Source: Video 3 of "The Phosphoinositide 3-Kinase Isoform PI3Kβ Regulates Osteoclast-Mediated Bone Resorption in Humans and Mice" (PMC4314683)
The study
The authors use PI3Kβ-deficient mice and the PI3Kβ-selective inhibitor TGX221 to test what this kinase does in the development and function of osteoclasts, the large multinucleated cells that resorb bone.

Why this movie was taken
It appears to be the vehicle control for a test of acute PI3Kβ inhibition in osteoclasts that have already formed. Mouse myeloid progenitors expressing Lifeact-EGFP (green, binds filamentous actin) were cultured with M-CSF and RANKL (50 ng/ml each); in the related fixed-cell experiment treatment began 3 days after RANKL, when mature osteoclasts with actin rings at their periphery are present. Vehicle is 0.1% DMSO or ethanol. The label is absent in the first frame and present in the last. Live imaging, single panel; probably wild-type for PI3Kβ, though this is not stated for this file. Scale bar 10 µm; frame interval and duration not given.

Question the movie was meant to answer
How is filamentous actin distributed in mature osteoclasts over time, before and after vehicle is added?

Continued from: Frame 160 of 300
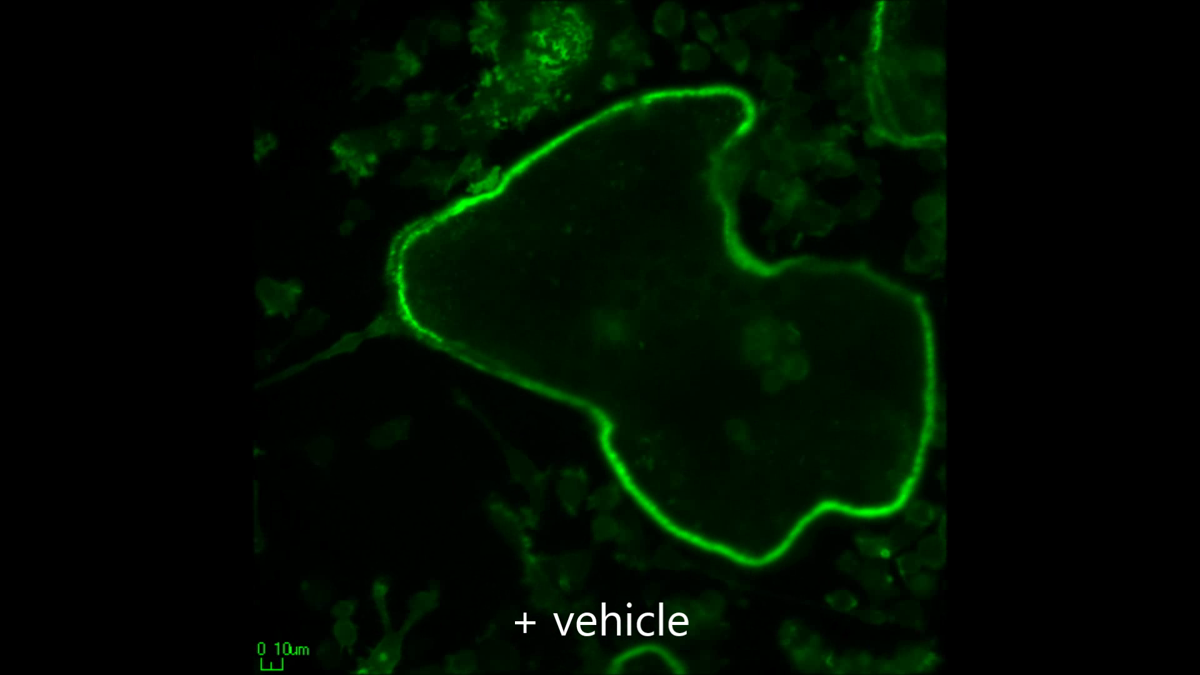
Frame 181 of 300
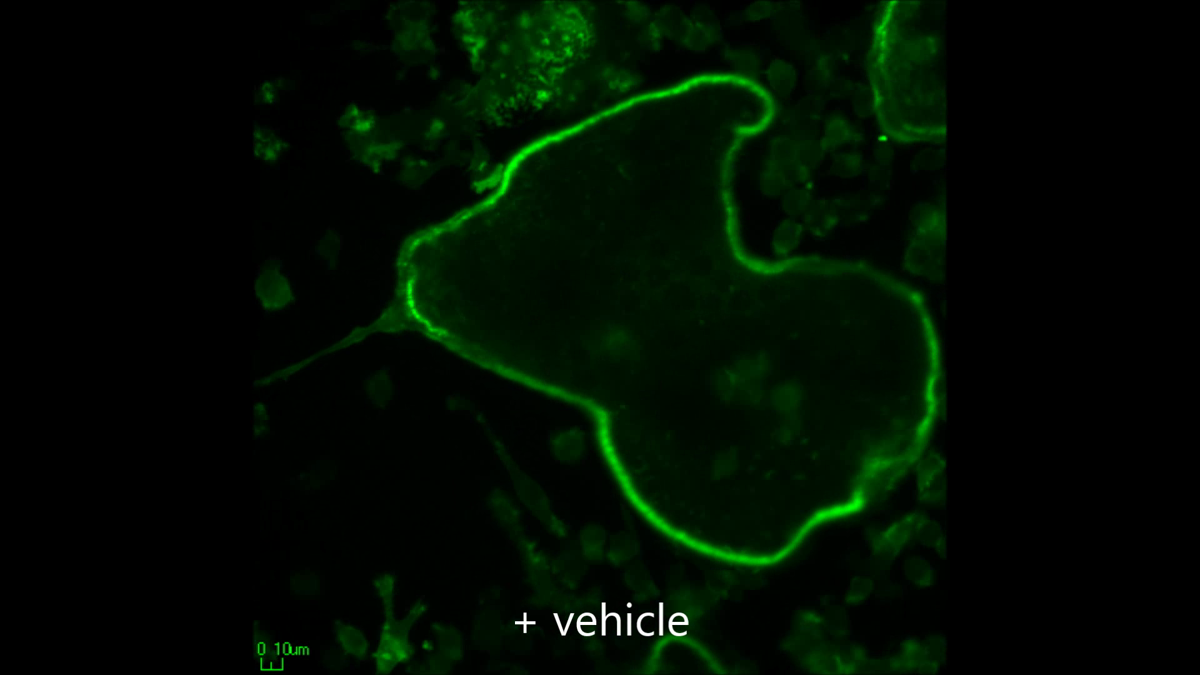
The central osteoclast's lower right corner, which had retracted with its belt intact, now loses it locally. The rounded corner first sharpens to a point, and the belt just above it thins and frays. That stretch then spreads into a broad haze as the edge pulls in by about 20 µm, leaving the lower belt with an abrupt bright end. Tension probably concentrates at the point until podosomes there detach faster than they are replaced. A small cell touches the tip during sharpening, but its role is unclear. By the end a faint strand runs along the outer side of the haze, perhaps early reassembly or residual actin.

The notch flank recovers, condensing from haze into a thin continuous belt as the hooked lobe tip advances about 6 µm. Local failure is therefore reversible under vehicle. At the left end the inner belt shortens and the outer track persists above it, consistent with the belt shifting onto newer podosomes.

The small upper osteoclast's grains spread more widely, still without a ring, and the upper right neighbour keeps a split belt.

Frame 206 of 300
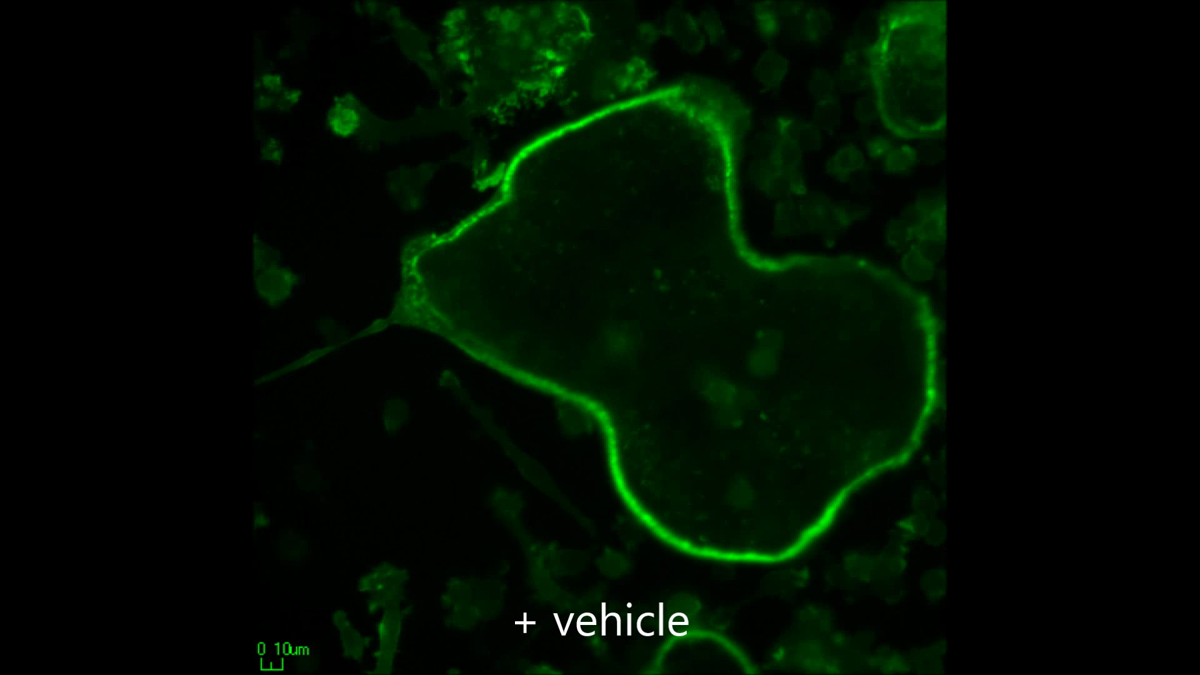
The central osteoclast's upper lobe now fails in the same sequence as its lower right corner did, which strengthens the idea that a sharpened, tensed tip is prone to losing podosomes. The hooked tip first holds its bright belt, then tightens into an angle. It next disperses into a hazy fan, and the remaining inner belt sits more than 20 µm behind the former tip. Haze extends beyond it, probably dispersing actin in membrane not yet withdrawn. The adjoining notch flank keeps a continuous belt, so the failure is confined to the tip.

The lower right haze meanwhile condenses into a continuous belt, completing the repair hinted at earlier and showing loss and reassembly running at once in one cell. At the left end both tracks loosen into a granular meshwork, so the outer track has not taken over as I suggested. Actin puncta in the cell's interior, sparse until now, more than double in number; they could be isolated podosomes or vesicle-associated actin.

The small upper osteoclast's grains gather into short streaks without a ring. The upper right neighbour's two tracks merge, and a hazy arc closes them into a ring with diffuse actin above it. Vehicle still permits belt repair.

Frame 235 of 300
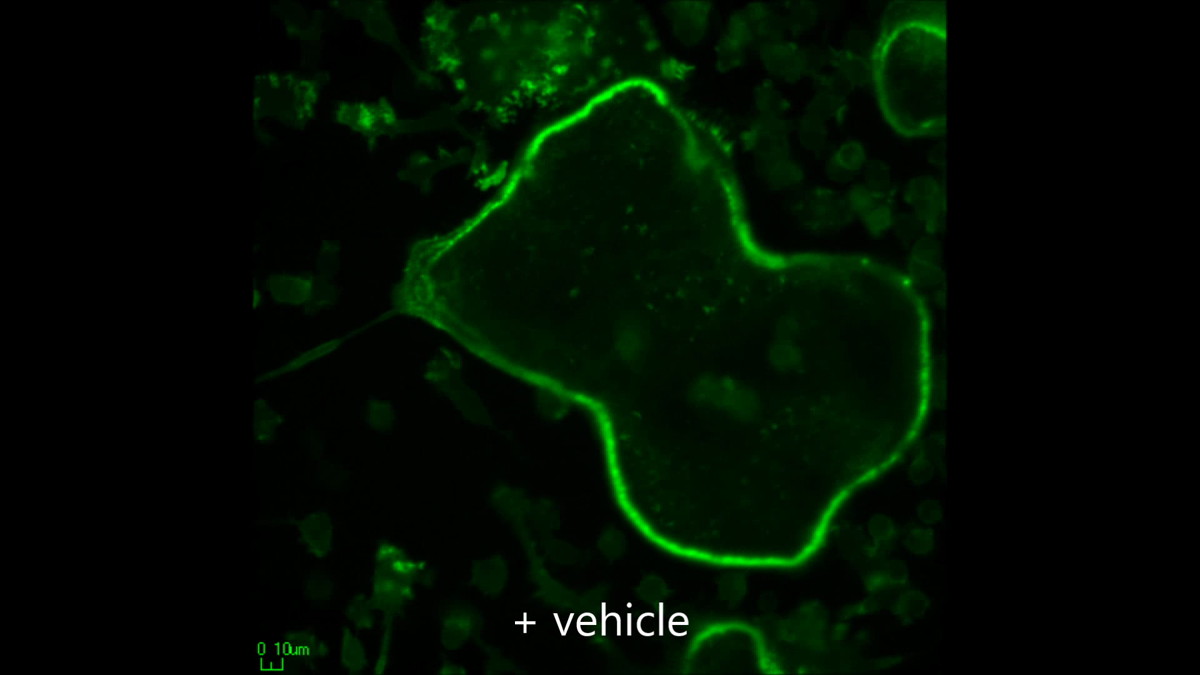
The central osteoclast is completing the withdrawal of its failed upper lobe tip and beginning to re-form a belt there. The hazy fan first narrows and dims, leaving a gap beside the surviving bright belt. By the end, thin strands cross this gap along an edge roughly 10 µm further in, with a small actin clump still inside. A row of short spikes emerges at the haze's outer margin and stays nearly in place as the cell retreats. These are probably residual adhesions or retraction fibres, though a neighbouring cell could own them.

The surviving belt rounds over a new peak while the lobe's left shoulder draws inward by several micrometres with its belt intact. The left end remains a meshwork, now with several parallel strands, so its belt has not re-formed. The interior puncta stay numerous and the brightest become more frequent.

The upper right osteoclast's hazy arc condenses into a sharp, closed ring about 45-50 µm tall. Diffuse actin lies beyond its upper side, so the ring probably sits inside the cell edge, as in the small upper osteoclast before vehicle; a sharper ring need not mean repair. The small upper osteoclast's streaks scatter again.

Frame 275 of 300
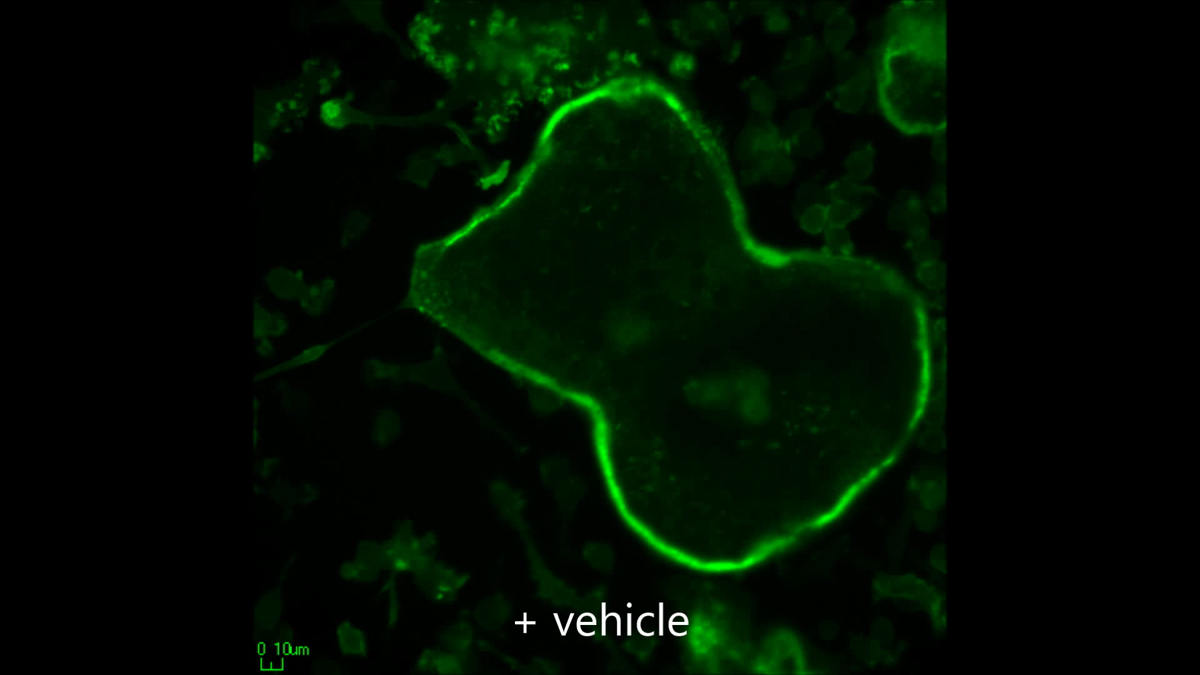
The central osteoclast completes the belt repair at its upper lobe while its left end loses more organised actin. On the failed notch flank, thin strands bridge the gap early. The bright belt then extends down from the peak until a continuous, grainy band covers the flank. The inner actin clump disappears and the upper flank bulges several micrometres outward, up to the row of spikes, which makes these more likely this cell's own residual adhesions. Late on, the peak flattens and its belt becomes hazy, perhaps as podosomes are rearranged.

At the left end the parallel strands fade into sparse grains inside a thin rim, which narrows slightly, so podosome loss probably exceeds renewal there. The lower lobe rounds off: its corner retracts about 10 µm while the concave step beside it fills outward, with a briefly frayed belt between them.

The neighbours fail again. The lower arc narrows, its right limb separates as a second small ring, and the older arc blurs into haze. The upper right ring begins to collapse inward: its upper side moves in by about 10 µm, and diffuse actin fills the part it leaves. This resembles the ring loss in the small upper osteoclast before vehicle, so it need not be caused by the solvent. Repair and failure remain local in the central cell.

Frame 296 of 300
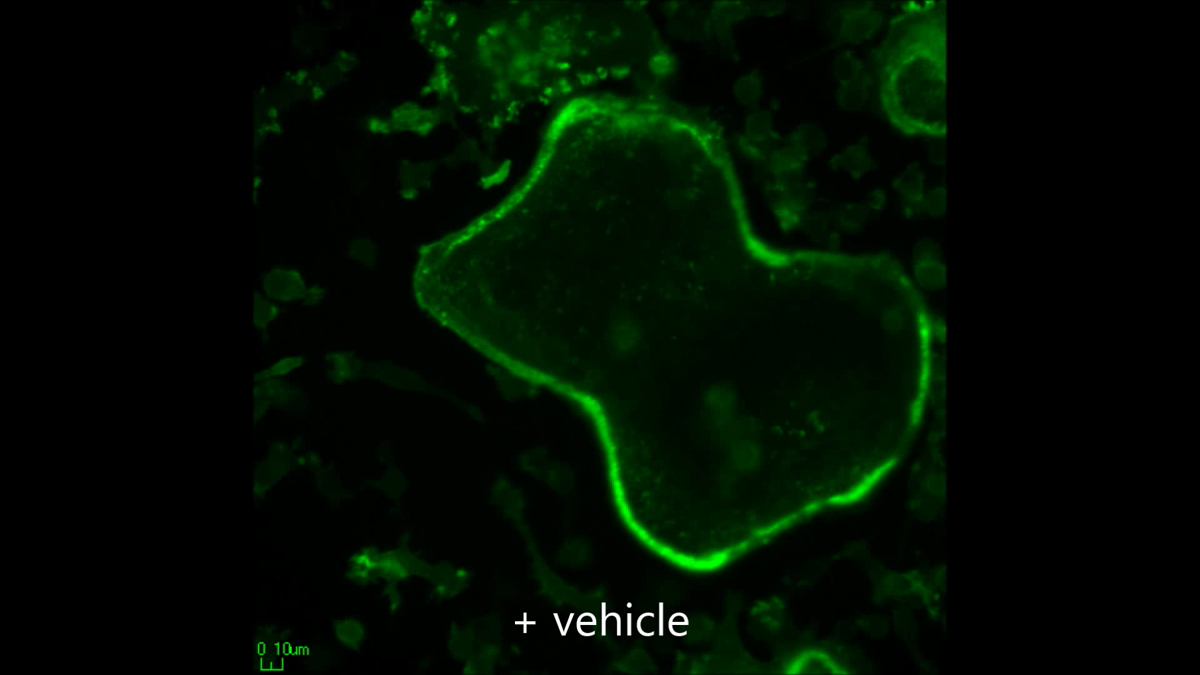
The central osteoclast regains a thin belt at its left end, reversing the net podosome loss I inferred there. While the taut spindle-shaped precursor stays linked to the corner, the edge remains pointed and sparsely lined. Midway through the interval the link disappears, the corner rounds and actin grains line up along it. Releasing a local pull probably helped podosomes reassemble, though the timing is only a correlation.

The flattened upper peak first recovers a smooth belt, so that haze was rearrangement. The belt then breaks just beyond the peak, leaving a bright end, and spreads into frayed strands as the edge withdraws by roughly 15 µm. Beside the lower lobe, the belt opens and blurs, then rejoins along an edge about 10 µm further in.

The upper right osteoclast's ring shrinks further, to about 34 µm, its left side also moving in, while a wide zone of diffuse actin surrounds it. Below, the small ring blurs and a sharp arc re-forms close by. The small upper osteoclast still lacks a continuous belt. Under vehicle, the central cell's belt thus persists through local failure and repair, while its neighbours fare less consistently.

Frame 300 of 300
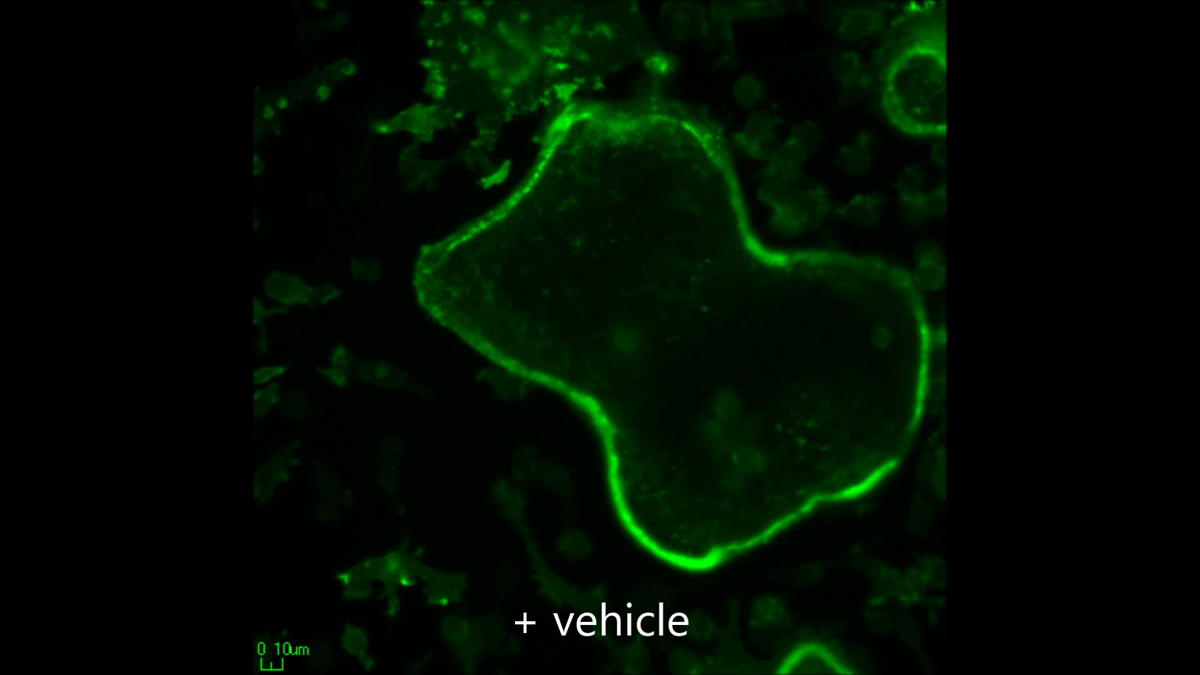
The central osteoclast ends the movie still renewing a podosome belt around most of its edge, with the upper peak still under strain. The belt over the peak draws in by a few micrometres. Its left shoulder narrows from a smooth, thick band to a sharper corner, with hazy actin spreading behind the flattened top. Earlier tips sharpened like this before some failed and others rounded off intact, so the outcome here is open. All this appears in the final image after identical repeats, so neither a pause nor a rate can be inferred.

The left end keeps its thin belt, with slightly more actin grains inside the margin. The small upper osteoclast's puncta are rearranged into ragged clusters, some crowding the peak, still without a ring. The upper right osteoclast's ring becomes somewhat sharper.

At this endpoint, vehicle has not abolished peripheral actin organisation in mature osteoclasts; local belt loss and repair form the background against which any inhibitor effect must be judged.

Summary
Mature osteoclasts attach through a peripheral belt of actin, which Lifeact-EGFP reports. Other work identifies such belts as packed, integrin-anchored podosomes, each lasting only minutes (PMC8639228, PMC5070766). The frame interval is unknown and each image is held for several frames, so times are frame numbers. At frame 1 the central osteoclast, about 280 µm long, has a nearly continuous belt. The small upper osteoclast's ring shrinks to a remnant by frame 19, before vehicle at about frame 23. The central cell then closes a belt gap by frame 52. Its lower left corner disperses and retracts by frame 70, and a thin belt re-forms by frame 91. Corners round off with intact belts at frames 113 and 142. The lower right corner fails by frame 181 and is repaired by frame 206, when the upper lobe tip fails; that flank regains a belt by frame 275. Across the movie the cell shortens to about 240 µm and widens crosswise, while its area stays within about 10% of the start. Probably, local contractile pull and podosome renewal set where edges hold, advance or withdraw.

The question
Filamentous actin stays mainly in a peripheral belt in the central osteoclast before vehicle (frames 1 and 19) and after it (frames 27, 52, 142, 206 and 300). A clear belt covers roughly 83-98% of its visible edge throughout, with local gaps, haze and repair. Interior actin is sparse, although small puncta become about three times as common from frame 206. Neighbours are less consistent: the small upper osteoclast never regains a ring, but its loss began before vehicle, and the upper right osteoclast's ring contracts from about 47 to 34 µm between frames 257 and 296. The movie answers the question clearly for this central cell, and only partly for mature osteoclasts in general. It shows no immediate or uniform vehicle effect. In the companion TGX221 movie, by contrast, one osteoclast's belt broadens, dims and moves inward around most of its edge by about frame 66. With five baseline images, few cells and no untreated comparison, this movie cannot exclude a slow effect or establish rates, and it says nothing by itself about PI3Kβ.

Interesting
Belts often fail where an edge has sharpened (frames 160–206), yet other corners round off intact (frames 113–142). Tension may detach podosomes only when renewal is too slow. The sequence is clear, the cause only moderately likely. Traction-force imaging with a podosome-core marker, plus myosin II inhibition or local laser cutting, could test it.

A spindle-shaped cell tethers the left corner, which stays disorganised until the link disappears, and a thin belt then returns (frames 275–296). External pull may block belt assembly. Confidence is low, from one event; cutting the tether or pulling with a micropipette would test it.

Whole-ring contraction occurs without inhibitor, in the small upper osteoclast before vehicle and the upper right one late on, while the central cell repairs its belt repeatedly. Size, nuclear number, age or declining health could set repair capacity. The difference is clear, its cause unknown. Tracking many cells with nuclear and viability markers, and comparing belt recovery with nuclear number, would separate these explanations and show how often collapse occurs in controls.

